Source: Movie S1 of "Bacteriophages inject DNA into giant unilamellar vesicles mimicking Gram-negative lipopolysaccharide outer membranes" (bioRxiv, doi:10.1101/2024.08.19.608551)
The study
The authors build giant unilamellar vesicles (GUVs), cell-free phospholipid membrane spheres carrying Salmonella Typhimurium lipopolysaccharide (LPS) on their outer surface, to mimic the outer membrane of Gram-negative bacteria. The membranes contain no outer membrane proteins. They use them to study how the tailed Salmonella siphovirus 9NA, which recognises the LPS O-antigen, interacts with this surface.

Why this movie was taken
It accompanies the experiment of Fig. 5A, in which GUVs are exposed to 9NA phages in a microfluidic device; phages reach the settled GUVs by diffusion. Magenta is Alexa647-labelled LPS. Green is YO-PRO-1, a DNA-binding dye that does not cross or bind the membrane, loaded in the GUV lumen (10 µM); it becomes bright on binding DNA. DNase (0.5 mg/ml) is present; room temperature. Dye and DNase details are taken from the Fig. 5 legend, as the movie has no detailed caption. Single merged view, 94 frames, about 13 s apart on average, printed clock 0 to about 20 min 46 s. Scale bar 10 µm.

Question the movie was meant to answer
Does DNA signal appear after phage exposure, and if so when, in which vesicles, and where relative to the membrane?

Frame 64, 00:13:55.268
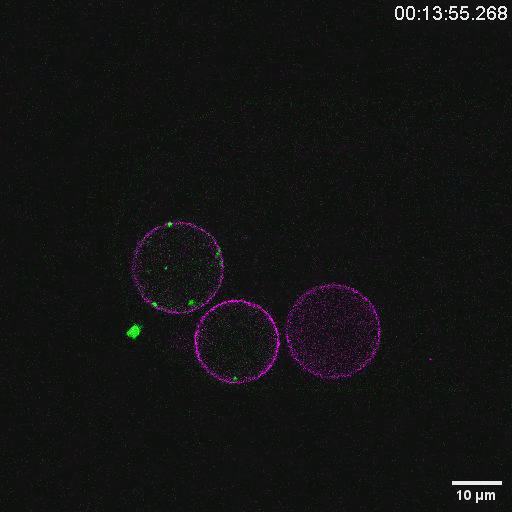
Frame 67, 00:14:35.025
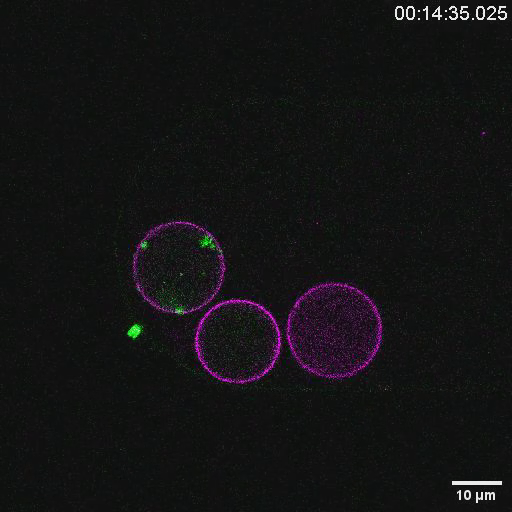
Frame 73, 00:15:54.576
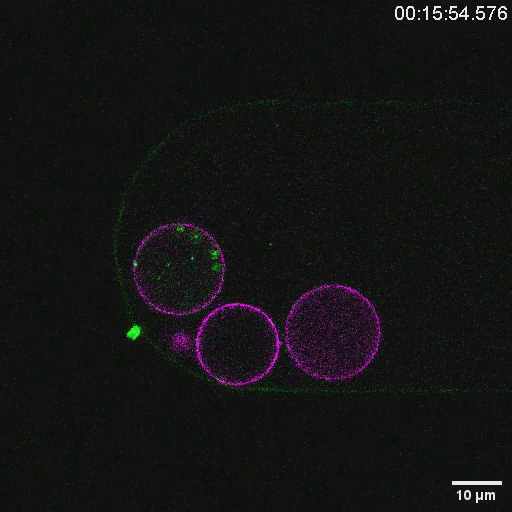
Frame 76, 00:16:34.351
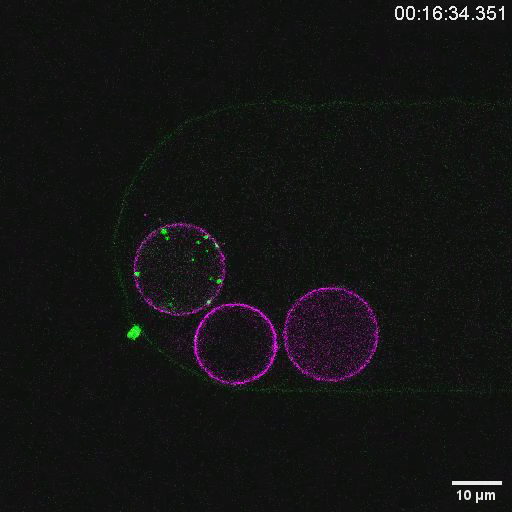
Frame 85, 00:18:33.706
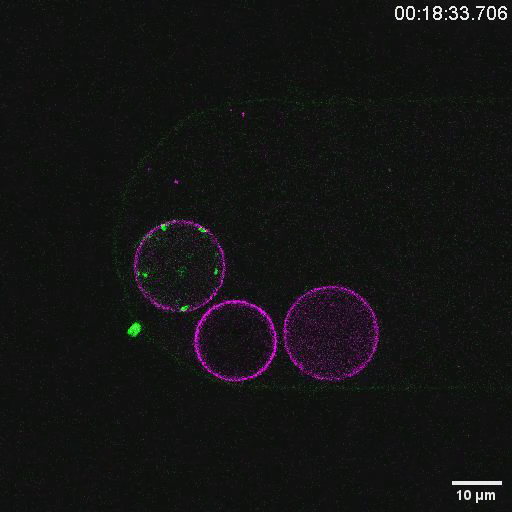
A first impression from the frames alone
One vesicle drains its small dye through an intact-looking LPS rim while its neighbour, with far more DNA arrivals, stays sealed. Frames: diffuse YO-PRO-1 in the middle lumen falls sharply from 15:28 to 15:54 and is nearly gone by 18:33. The LPS rim stays closed and round, and the trap walls light up in the dye channel. The upper vesicle takes in many more DNA bodies and keeps its dye. Known: with phage T5, conductance through the phage pore rises when ejection ends. Inference: leakage is a rare all-or-none event, not a steady cost of each ejection. It could come from one phage channel that failed to reseal or from a phage-independent membrane defect. The drain follows this vesicle's busiest spell of DNA foci.

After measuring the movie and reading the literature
A swelling vesicle suddenly springs a leak
In one movie, one of two dye-filled bacterial-membrane-like vesicles slowly swelled for about 15 minutes, then within about a minute shrank back and lost its dye while its rim stayed closed; the timing fits a pore opened by membrane tension better than one leftover virus channel, but tension and virus involvement were not tested.

What cannot be tested comes first: there is one movie, one leaking vesicle, no phage-free control and no osmolarity value. Cause and mechanism below are inference.

The first reader was right about what happens. Of two dye-filled vesicles, the middle one suddenly loses its YO-PRO-1: about half is gone by frame 72 and 83% by frame 74, with a time constant of 23 s, range 12-34 s. The trap walls brighten in the same 13 s interval and trap fluid first brightens near the vesicles, so the dye most likely came from there. Focus and bleaching do not explain it. The LPS rim stays closed. The signal was not perfectly flat beforehand: a loss of 6-11% beyond dilution may precede the sudden fall.

The pixels add something the first reader missed. This vesicle swelled from 7.88 to 8.12 um in radius, 6% in area, then shrank back to 7.87 um, starting with the leak, and did not swell again. The other two gained 2-3% in area and did not shrink. Swelling, abrupt shrinkage and content loss starting together suggest a membrane stretched until it pored.

One phage channel left open does not fit the rate. With phage T5's 1.5 nS as a guide, one channel would need an hour or more; over a hundred would have to open together. An effective pore of about 0.1-0.3 um radius suffices (assumed diffusion constants). Charged and asymmetric vesicles porated by other means are already known to look closed yet empty all-or-none in a minute or two, and hypotonic swelling with poration is known. The sugar content of the phage mix is not stated.

Did phage pull the trigger? Bright DNA foci cluster in the four frames before the leak, 10 detections against 21 in the preceding 67 frames, but the cluster disappears at the loosest threshold and is weak away from the rim. The upper vesicle received far more DNA with no detected loss, although haze could hide a slow one. I give the phage trigger 20%.

The paper's text, Figs 1, 4 and 5 and the supplement do not report this event. It states that membranes stayed fully intact, from phase contrast; the movie is consistent with that for one vesicle and shows a counterexample in the other. That says nothing about how often leaks occur. A practical point follows: a vesicle that has lost its reporter dye should not be scored as having received no DNA. I rate this a new case of a known kind.

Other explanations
1. ONE PHAGE CHANNEL LEFT OPEN as the whole leak (under 5%). For: T5 leaves about 1.5 nS after ejection with DNA still attached. Against: converted with an assumed saline conductivity, one channel gives tau of 3600-5400 s; the measured rate needs about 110-450 channels at once. It does not explain swelling then shrinkage. 9NA's own conductance is unknown, so this is a comparison with another phage.

2. PHAGE ACTIVITY TRIGGERED THE PORE (about 20%, nested in the best explanation). For: bright foci cluster in the 4 frames before the drain at strict thresholds. Against: the cluster vanishes at the loosest threshold and is weak away from the rim; the same spots recur; the upper vesicle took far more DNA without a detected leak; n=1.

3. PHAGE PORES CAUSED THE SWELLING by admitting small solutes (about 5%). Against: the vesicle with most ejections swelled least, and swelling began before most foci. For: a small early loss of dye is possible.

4. CHARGE ASYMMETRY, RESIDUAL OIL, LIGHT DAMAGE OR LPS AGGREGATES weakened this vesicle without phage (about 50% as trigger; untested). A magenta blob beside it brightens at frame 73, after the leak began.

5. FOCUS, BLEACHING OR DISPLAY as the cause of the dye loss (under 2%).

6. OUTSIDE DYE lit the walls by coincidence (about 5%). Against: same frame interval, and first rise near the vesicles. For: walls were already creeping up from about frame 40.

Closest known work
NEAREST: PMC8188222 (opened): charged GUVs after electric or detergent poration; survivors with closed outlines lose optical contrast all-or-none within 1-2 min through submicroscopic pores over 13 nm. Same: closed outline, near-complete loss in about a minute, some vesicles only. Differs: applied poration, no LPS, no phage, no slow swelling. LEFT AS NEW: one example in an LPS vesicle exposed to phage, with its radius trace, and no evidence yet on cause.

PMC10919074 (opened): inverted-emulsion asymmetric GUVs, authors shared with this study; charge asymmetry and oil residues increase leaking and bursting after poration. Differs: POPG, electric pulses.

PMC4197780 (opened): hypotonic giant vesicles swell, pore and shrink in cycles. Differs: pores of about 1 s, partial release, repeats.

PMC3871697 (opened): T5 ejection across FhuA membranes, 0.5 nS during release plus 1 nS at its end, DNA stays attached. Differs: protein receptor, no whole-vesicle dye loss.

PMC9040846 (opened): stochastic rupture of GUVs under tension.

PMC5082891 (search result only): nystatin pores and osmotic rupture.

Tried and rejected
Focus or brightness: rejected by regression on rim brightness and unchanged rim width. Bleaching or gain: neighbours and stuck particle do not fall. Dye wave from the channel: frame-72 rise is larger near the vesicles. Swelling as a fitting artefact: two estimators and a rim-brightness covariate agree.

WENT AGAINST MY READING: the lumen was not level before the drain, and dilution does not account for all of the early fall (my first draft said it did). The cluster of foci before the drain depends on threshold, and some rim detections remain afterwards (my first draft said essentially none). All three vesicles swell a little. Not testable: DNase entry, since the reporter dye is gone. The first circle fit crashed and was redone; a particle check failed and was redone.

